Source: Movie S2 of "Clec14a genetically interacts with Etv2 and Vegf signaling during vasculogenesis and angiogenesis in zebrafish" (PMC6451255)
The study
The authors made a zebrafish clec14a mutant by TALEN genome editing. Clec14a is a transmembrane protein of vascular endothelial cells. They combine the mutation with low doses of morpholinos (MO, which reduce the function of a chosen gene), including one against etv2, a transcription factor that regulates early blood vessel formation, and examine vessels and blood circulation.

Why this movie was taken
It shows the tail region of a live clec14a−/− embryo injected with a low dose of etv2 MO (0.25 ng), at 48 hours post-fertilisation. A companion movie (Movie S1) shows a wild-type embryo given the same dose. Single panel, anterior to the right. The view appears to be transmitted light with no fluorescent marker visible; the imaging mode for the movie is not stated. 333 frames, 640 by 480 pixels; frame interval and scale are not given, and no clock or scale bar is seen in the frames supplied.

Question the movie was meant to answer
What is the state of blood circulation in the tail of this embryo?

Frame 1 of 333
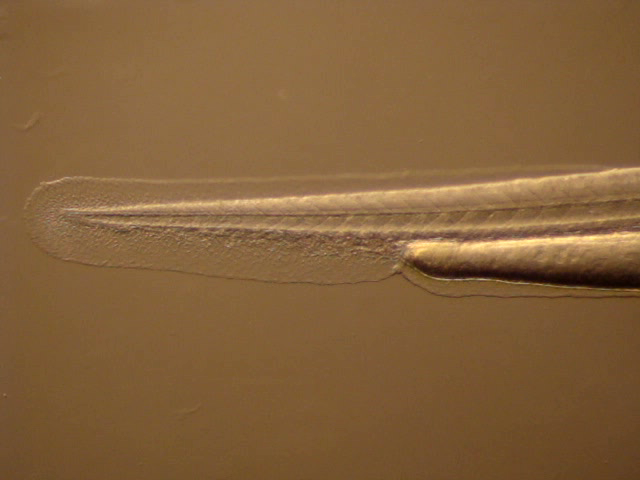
In a normal zebrafish at two days, the heart drives red cells tailward through the dorsal aorta beneath the notochord. The blood turns near the tail tip, returns through the caudal vein, and some of it passes up the intersegmental vessels between somites. These tubes are built by endothelial cells, whose early specification depends on the transcription factor Etv2. Here etv2 is only slightly reduced, in endothelium that also lacks Clec14a, so the experiment asks whether the two deficits together leave a vascular circuit unable to carry blood.

The tail itself has formed well: somite boundaries repeat along the trunk, the axis is straight, the fin fold surrounds the tail, and the yolk extension tapers to its end near the anal opening. A gross patterning failure is therefore an unlikely cause of any circulation defect. Behind the yolk extension, the ventral tissue looks granular where the caudal vein plexus and its blood-forming niche normally lie, but with contrast coming only from refraction, I can't separate endothelium, blood cells and mesenchyme there. No obvious red pool of stalled blood stands out. One still frame cannot show flow; the test is whether cells move along the aorta and vein in later frames.

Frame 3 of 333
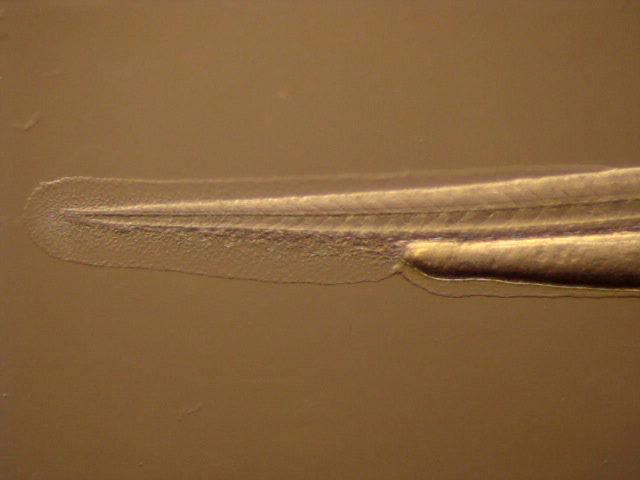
The tail proper shows no detectable blood movement over these first three frames, but a faint stream may be running further forward. In the most anterior trunk in view, just above the yolk extension where the cardinal vein should lie, fine texture shifts toward the head by little more than a tenth of a somite length. The strip nearer the anal opening and the granular caudal vein plexus region behind it keep the same pattern.

Three frames probably cover less than one heartbeat, so the trunk shift is only a hint and the stillness of the tail is not yet established. If both hold, the heart pumps and venous blood returns from some point ahead of the anal opening, and the tail beyond it is left out. Stillness alone cannot separate tail vessels that failed to form a continuous lumen from open vessels that receive plasma but few red cells.

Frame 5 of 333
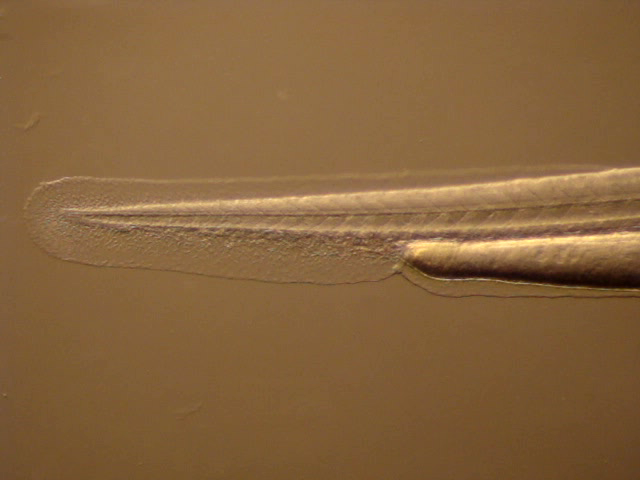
Cells in the anterior trunk probably continue to move headward just above the yolk extension, while the tail behind them stays still. Across these two further frames the same fine texture shifts again in the venous direction, by a small fraction of a somite. No cell can be followed closer to the anal opening or in the plexus, where the grains only sharpen and soften as the empty background does, which I read as video compression.

The somites and fin fold are also still, so gross body movement is not producing or hiding this signal. The muscle may be quiet because of anaesthetic, which is common in such recordings but not stated here. A steady headward drift confined to one narrow strip is hard to explain except as blood in a vein, and it argues against a stopped heart. The wild-type companion given the same dose is the right comparison, because there the moving cells run through the whole tail.

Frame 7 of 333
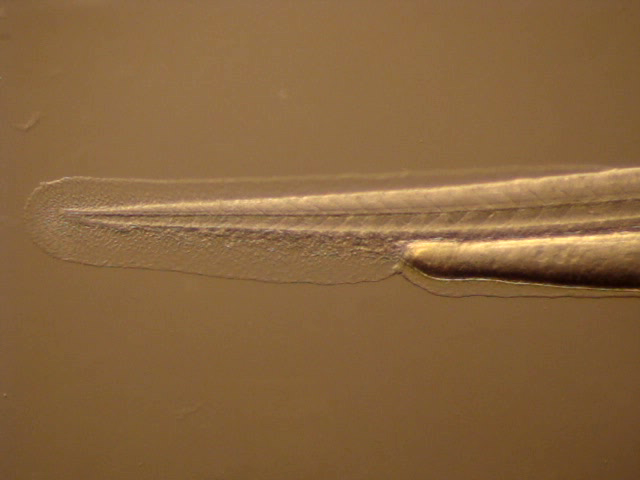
The trunk vein probably keeps carrying cells toward the head, and the tail still shows no sign of circulation. In frames 5 to 7 the fine texture above the anterior yolk extension again shifts slightly headward. No cell advances near the anal opening, and the coarse grains just behind it keep their places, with changes no larger than those in the empty background.

These frames are too few to judge an arterial pulse. A pulse need not be large to matter: weak flow through a narrow aorta could nudge the neighbouring tissue by far less than a cell's width. Both deficits act in the endothelium, so a poorly formed or unconnected stretch of axial vessel between the trunk and the tail is a reasonable guess, but these frames do not show the vessel walls well enough to test it.

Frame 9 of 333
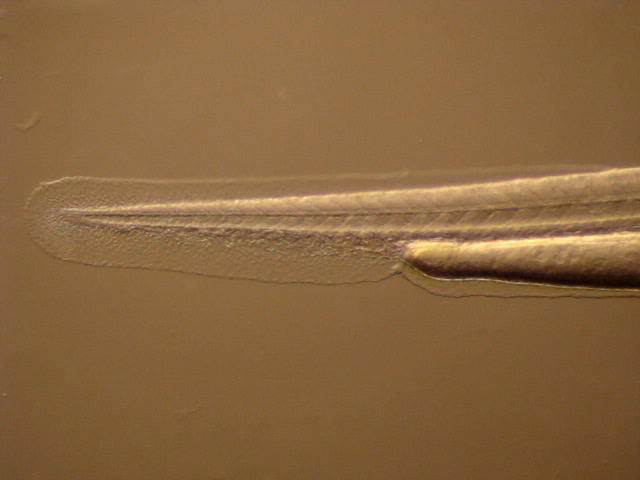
Blood probably moves in both directions in the anterior trunk while the tail vessels carry none that I can see. From frame 7 to frame 9 a headward shift continues just above the yolk extension, and a weaker tailward shift appears above it, nearer the notochord, where the aorta should run. That pairing is what an artery lying over its vein would give. Neither reaches the plexus region behind the anal opening, where changes in texture match those in the empty water.

The whole tail nonetheless looks healthy: the somites stay clear, with crisp boundaries and none of the opaque patches that dying tissue often shows. Zebrafish embryos at this age are small enough for oxygen to reach their tissues by diffusion through the skin, and mutants without a heartbeat survive for days. Good form in the tail therefore says little about whether its aorta and vein are open.

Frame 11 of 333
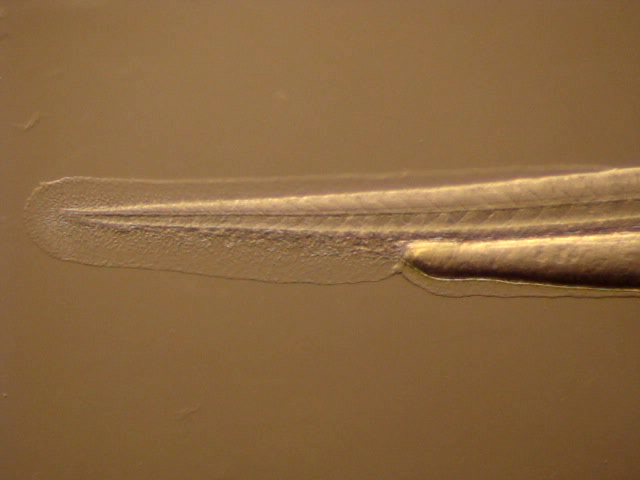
The trunk vein still drains headward above the anterior yolk extension, but no moving blood reaches the tail. From frame 9 to frame 11 fine texture in that strip again steps toward the head. Around and behind the anal opening no cell advances, and none climbs the somite boundaries of the tail, where intersegmental vessels would run.

The grains of the plexus region keep their arrangement across all the frames so far, so most are probably resident tissue, such as stromal cells, endothelium or blood progenitors lodged in the niche. Trapped red cells would also stay put, so the pattern cannot tell an empty vein from one holding stalled cells. With venous return in the trunk, a stopped heart becomes an unlikely reason for the still tail, and a fault along the vessels between trunk and tail becomes likelier.

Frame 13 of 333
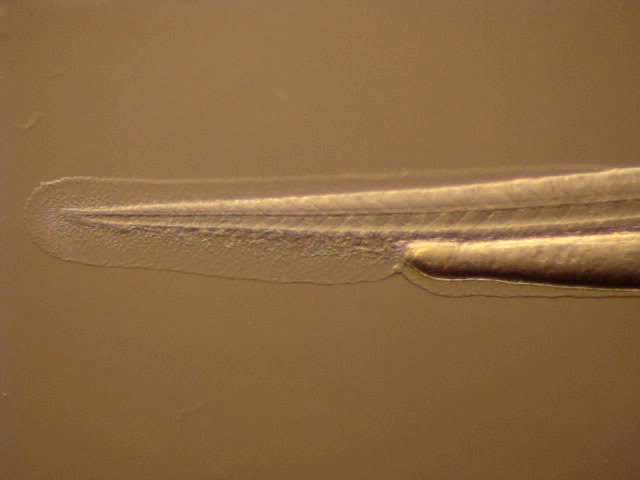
Cells keep returning headward in the trunk vein above the anterior yolk extension, clearly enough between frames 11 and 13 to follow their shift. The tail circuit does not share in it: no cell advances near the anal opening, and the plexus grains stay in place with only the slight softening seen in the empty water too.

Moving cells in the trunk mean that this embryo has made blood. That fits other zebrafish work, in which loss of Etv2 function disrupts endothelial development while primitive red cells still form fairly normally (PMC2654924). A lack of blood cells is therefore a poor explanation for the empty tail, and a fault in the vessels is likelier. This movie cannot show which, because the vessel walls cannot be resolved.

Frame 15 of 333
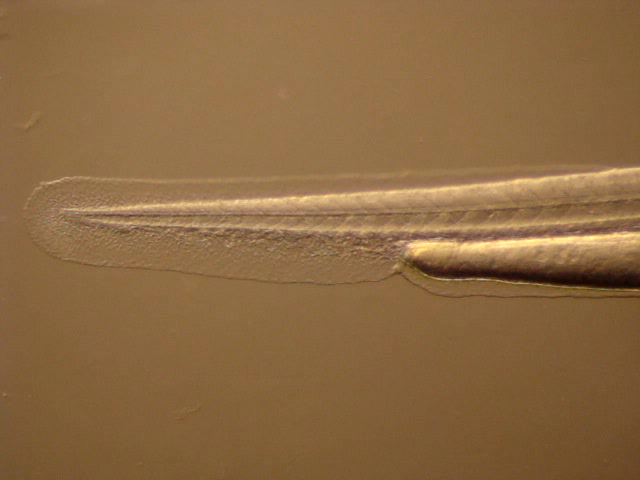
The trunk vein keeps carrying cells headward above the anterior yolk extension from frame 13 to frame 15, and the tail stays without visible flow. The plexus grains behind the anal opening sharpen in place without moving toward the heart, as returning venous blood would.

This embryo alone cannot show that the two deficits act together. Etv2 switches on many endothelial genes, and clec14a is thought to lie downstream of it in zebrafish (PMC6852297). A small loss of Etv2 might therefore be tolerated until Clec14a is missing too, probably leaving too few endothelial cells, or poorly assembled ones, to extend a continuous tube into the tail. Testing that needs both the wild-type embryo given the same dose and a clec14a mutant without the morpholino, to show that neither deficit stops tail flow by itself.

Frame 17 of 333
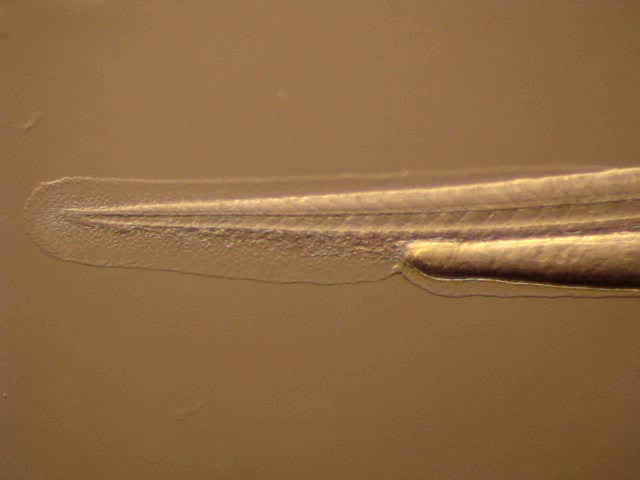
Venous cells continue headward in the anterior trunk from frame 15 to frame 17, and the tail circuit behind them does not change. No cell advances near the anal opening, and the plexus grains hold their places with only the flicker seen in the empty water.

By this age, cause and consequence may be hard to separate in the unperfused part. In zebrafish without flow, the aorta and vein can still assemble, but without blood pressure and shear their lumens tend to stay narrow or collapse. If blood has always turned back before reaching this tail, a small early endothelial fault there could have been made worse by the lack of flow itself, while the perfused trunk vessels were kept open by theirs. That history is a guess; vessel labelling before the onset of circulation would be needed to tell a primary defect from a secondary one.

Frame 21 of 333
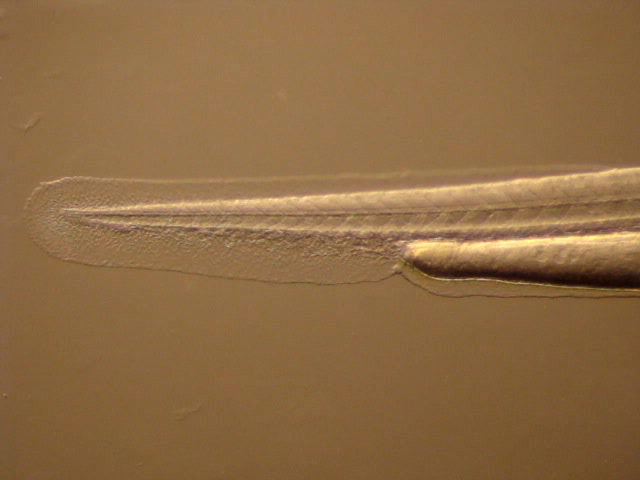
A short circuit is taking shape in the anterior trunk: from frame 17 to frame 21 cells move headward just above the yolk extension, and a fainter stream above them, under the notochord, moves tailward. The venous stream begins only about five somite lengths ahead of the anal opening. Behind that point no cell advances, and the plexus grains keep their arrangement.

This places the failure along the body. If the aorta is open only over the trunk, blood entering it would be expected to turn back into the vein through a short connection, and the paired opposite streams fit that. Poor pumping alone is a less likely cause, because a weak heart would be expected to slow flow along the whole circuit and not to stop it at one level. The connection itself is too small to see clearly, so its route is inferred.

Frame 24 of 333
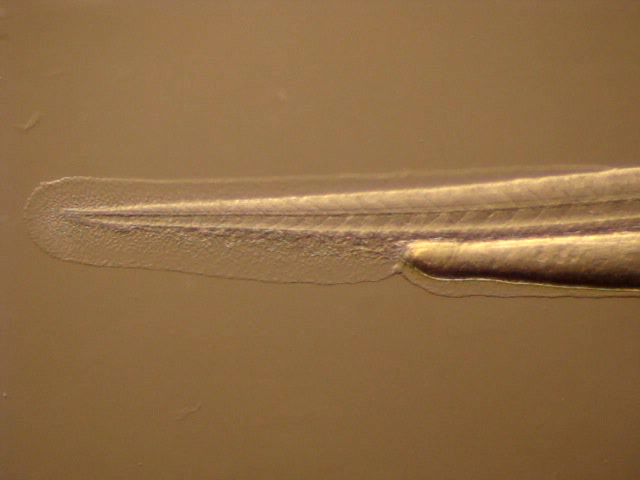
The trunk vein continues to return cells headward from frame 21 to frame 24, and the tail circuit stays still. The venous stream is visible only ahead of a point about five somite lengths in front of the anal opening; behind it the plexus grains stay in place with only the flicker seen in the empty water.

Pigment is not hiding blood in the tail: no dark melanophores are visible along the trunk or ventral tail, where wild-type embryos of this age usually have them. The embryo was probably treated with PTU, which blocks melanin synthesis, though this is not stated. A pigment mutation or marked developmental delay could also explain the absence, but the long, straight tail argues against a large delay. If the heart beats two to three times per second, as is typical at this age, and the movie was recorded at ordinary video rates, these frames span about two beats; both are assumptions.

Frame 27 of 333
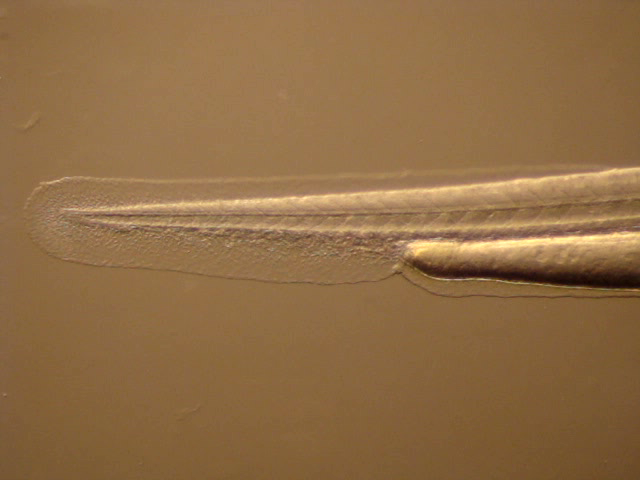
Cells still run headward in the trunk vein from frame 24 to frame 27, and none enter the tail. Over the movie so far the same venous stream has advanced at roughly one somite length every 15 to 17 frames, while the plexus grains behind the anal opening only flicker in place.

General morpholino toxicity is not an obvious explanation. In other zebrafish work, toxic or off-target morpholino effects often bring cell death, a bent or shortened axis and misshapen somites, whereas this tail is straight with regular somites. A defect confined largely to the vessels therefore seems more likely, although a subtle off-target effect could still be present. Injected doses also vary between embryos, and one that received somewhat more etv2 morpholino could lose tail flow for that reason alone, so the proportion of affected siblings matters more than this single animal.

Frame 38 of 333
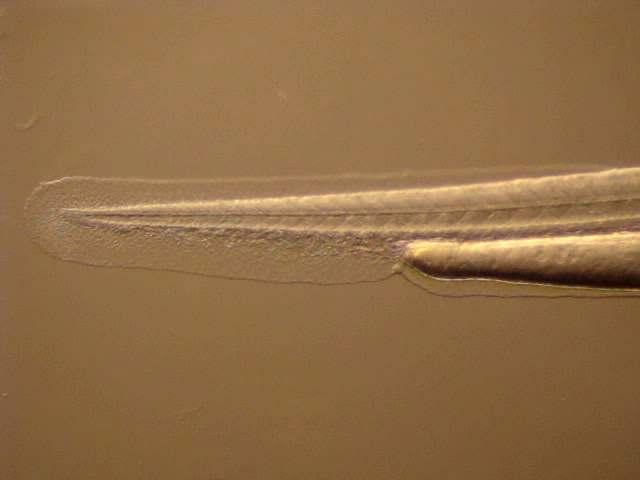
Blood in the anterior trunk now shows both limbs of a short circuit. From frame 27 to frame 38 cells under the notochord move tailward, where the aorta should run, and cells just above the yolk extension return headward, where the cardinal vein should run. The two streams overlap only ahead of a level about five somite lengths in front of the anal opening. Beyond it, neither the axial strip nor the plexus region shows any directed movement.

The heart is therefore pumping and the trunk vessels are open, so the still tail reflects a circuit that ends early. An artery and vein probably join near that level, letting blood return without entering the tail. Cell-free plasma could still seep further back, because plasma gives almost no contrast in transmitted light; a fluorescent tracer injected near the heart would show whether the tail vessels are open and connected.

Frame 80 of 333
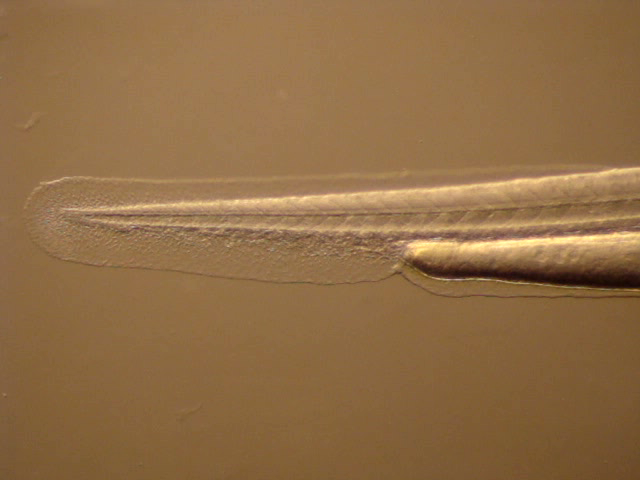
The short trunk circuit keeps running from frame 38 to frame 80: tailward cells under the notochord, headward cells above the yolk extension, and nothing moving beyond the level where they meet. Many successive cells follow the same two paths, so this is steady circulation over a shortened route and not a brief burst. The plexus grains behind the anal opening keep their arrangement.

If the tail remains bypassed, it probably affects blood formation as well. In normal zebrafish, stem cells that emerge from the aortic wall from about a day and a half enter the circulation and begin to settle in the caudal plexus around this age. A circuit that ends in the trunk would be expected to deliver few to that niche by the blood route. The unlabelled grains cannot show whether any have arrived.

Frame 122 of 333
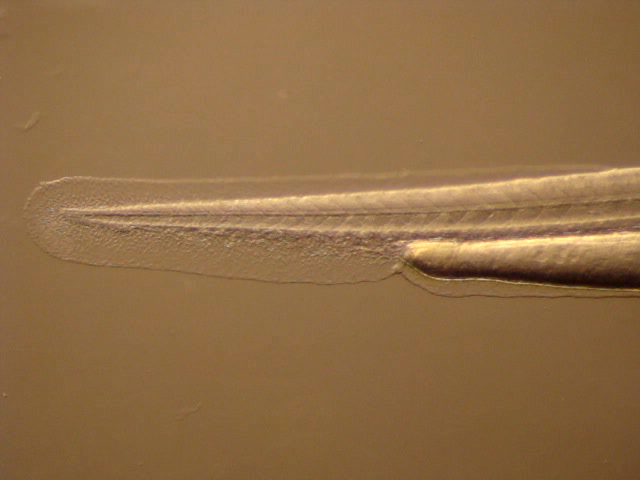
Blood continues around the short trunk circuit from frame 80 to frame 122, tailward in the upper stream and headward in the lower, and the tail beyond it stays unperfused. The whole tail also shifts along its length by a tiny amount about once every 12 frames. At ordinary video rates that would be two to two and a half times per second, close to a heartbeat at this age, so the heart probably rocks the body even where no blood arrives.

Bleeding within this tail is an unlikely reason for the missing flow. Loss of Clec14a in mice has been linked to overactive VEGF receptor signalling (PMC7001304) and to haemorrhage, so fragile endothelium is worth considering. A ruptured vessel would be expected to leave blood in the neighbouring fin fold or between the somites, yet both stay clear, with no visible clot or swelling. A small leak or bleeding outside this view cannot be excluded.

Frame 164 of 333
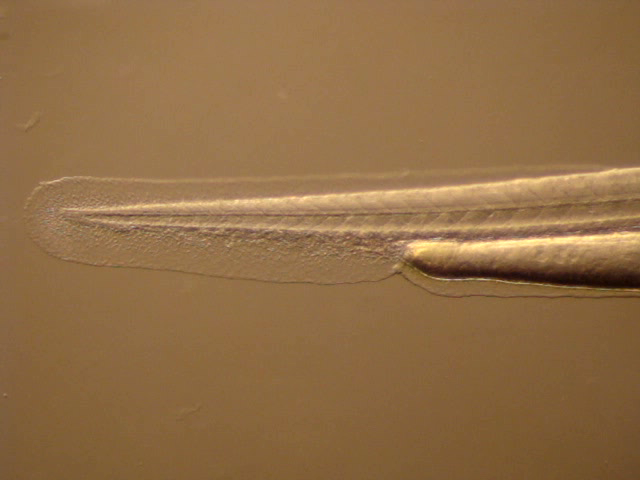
The short trunk circuit keeps carrying blood from frame 122 to frame 164, with opposite streams above the yolk extension, while the plexus grains keep their arrangement up to the anal opening and no cells pass through the tail.

The plexus just behind the anal opening has a slight haemoglobin-like tint that stays in place. It could mark a few red cells trapped in an unconnected or stagnant part of the vein, although refraction along high-contrast edges gives similar tints elsewhere, including beside the notochord. In zebrafish, some primitive red cells mature in this posterior region, so stationary red cells there need not have arrived from the heart. A haemoglobin stain or red cell reporter would settle whether blood is held in the bypassed tail.

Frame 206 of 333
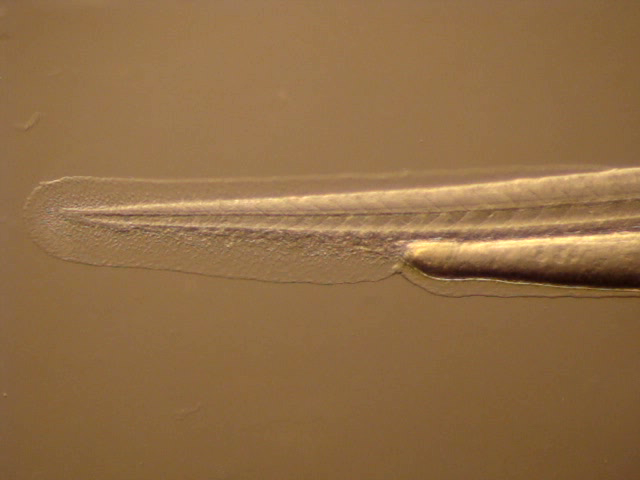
Blood keeps circling in the anterior trunk from frame 164 to frame 206 and still does not enter the tail, where the plexus grains keep their arrangement. The haemoglobin-like tint just behind the anal opening persists in the same place at the same strength. A passing video flicker is therefore a poor explanation, but it could still come from refraction, and it does not prove that red cells are held there.

The Clec14a side may explain why a mild second deficit is needed. In other endothelial studies, Clec14a binds the matrix protein multimerin-2, and its relative CD93 binds the same partner (PMC5671938). Such overlap could let vessels form without Clec14a until lowered Etv2 reduces the endothelial programme more broadly. That is a guess: this movie shows where blood stops, not which step of vessel assembly failed there.

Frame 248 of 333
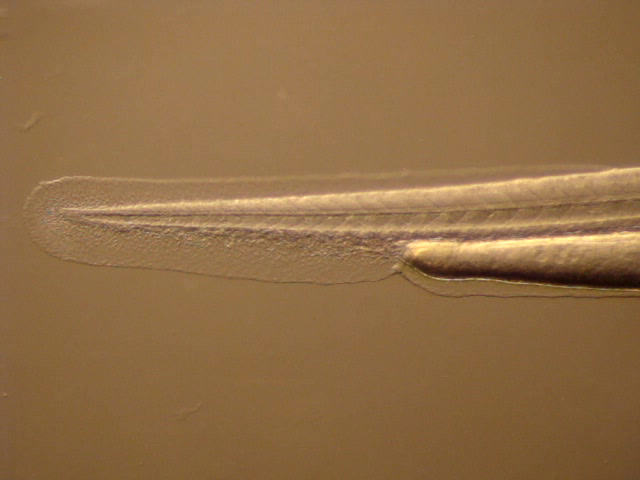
The trunk circuit continues unchanged from frame 206 to frame 248. Cells move tailward under the notochord and headward above the yolk extension, the venous ones covering about a somite length in 12 to 15 frames, and none is seen behind the level where the streams meet. The plexus grains behind the anal opening keep their arrangement.

Missing tail flow need not mean missing tail vessels. In zebrafish etv2 mutants, vessel formation partly recovers between one and three days, and that recovery fails when the related ETS factor Fli1b is also lost (PMC12010910). Vessels in this tail may likewise have formed but too late, too narrow or too poorly connected to join the circulation already running in the trunk. That is a guess; an endothelial reporter imaged earlier and at this stage could distinguish delayed assembly from lasting absence.

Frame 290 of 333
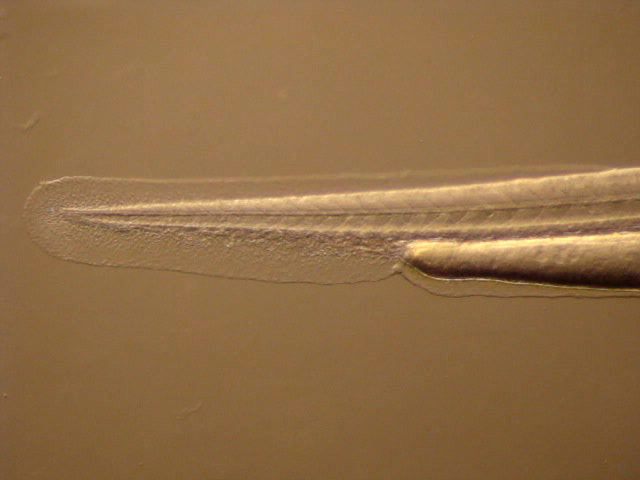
The trunk circuit keeps running from frame 248 to frame 290, with clear headward tracks in the vein and tailward ones in the aorta, while the tail plexus changes only by the flicker shared with the water. The level at which blood turns back has not advanced toward the tail.

One possible root of the fault lies in cell fate. In zebrafish etv2 mutants, some vascular progenitors die and others become skeletal muscle instead of joining the axial vessels (PMC7271194). A low dose should divert far fewer, and here enough endothelium clearly remained to build trunk vessels. Clec14a loss might then hinder the remaining cells from completing the tail part of the circuit. That is a guess: the regular somites neither support nor exclude it, since a few converted cells would be invisible without a lineage label.

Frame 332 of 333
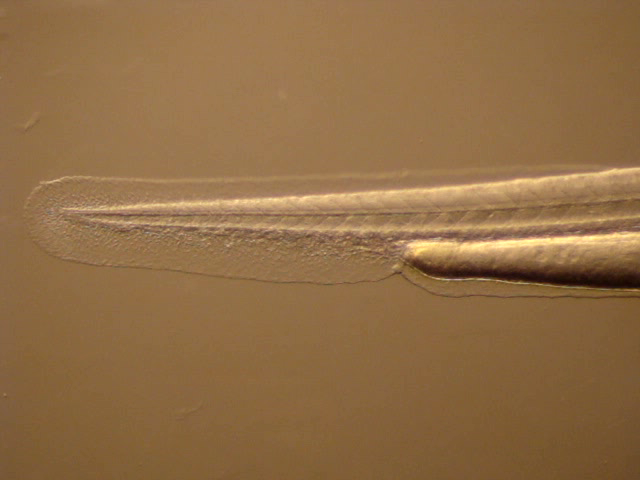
Blood still circles in the short trunk loop from frame 290 to frame 332, and none has entered the tail. Cells run tailward under the notochord, turn back about five somite lengths ahead of the anal opening, and return headward above the yolk extension. Behind that level the axial strip keeps its texture, and the plexus grains vary only with flicker shared by the water. Sparse, very fast cells could be missed there, but a stream like the one in the trunk could not.

With the somites, notochord and fin fold well formed and the heart evidently pumping, the likeliest reading is a vascular failure confined to the posterior part of the circuit. Lowered Etv2 probably supplies too little endothelial programme for cells lacking Clec14a to build or connect the tail vessels. That remains a guess, because the vessel walls are not visible. A wild-type embryo given the same dose fills its tail vessels, but synergy also depends on uninjected mutants.

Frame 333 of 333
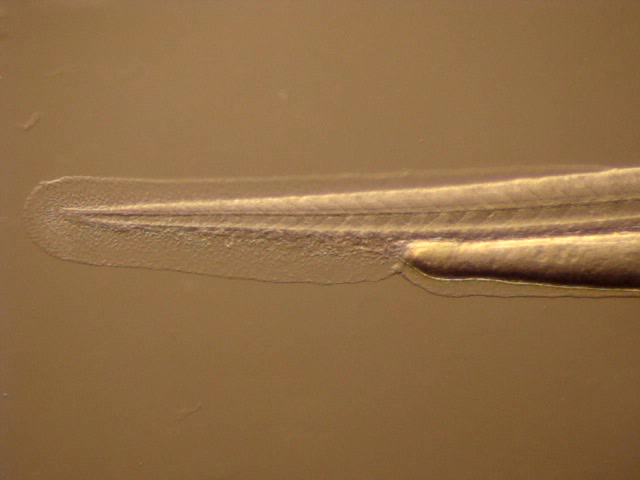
The circuit did not visibly change between these last two frames. One step is too brief to show the slow trunk cells moving on its own, so this pair neither adds to nor weakens the short loop seen up to frame 332. In the tail no cell steps along the expected aorta or vein, and the plexus grains behind the anal opening only soften in place, as the empty water does.

The answer to the movie's question is therefore that blood circulates through the anterior trunk and turns back before the anal opening, leaving the tail itself without visible flow while its somites, notochord and fin fold remain well formed. That fits endothelium in which lowered Etv2 and missing Clec14a together probably leave the posterior circuit incomplete. Whether the tail vessels are absent, closed or merely unconnected cannot be decided from this view, but a stopped heart or a lack of blood cells can be set aside.

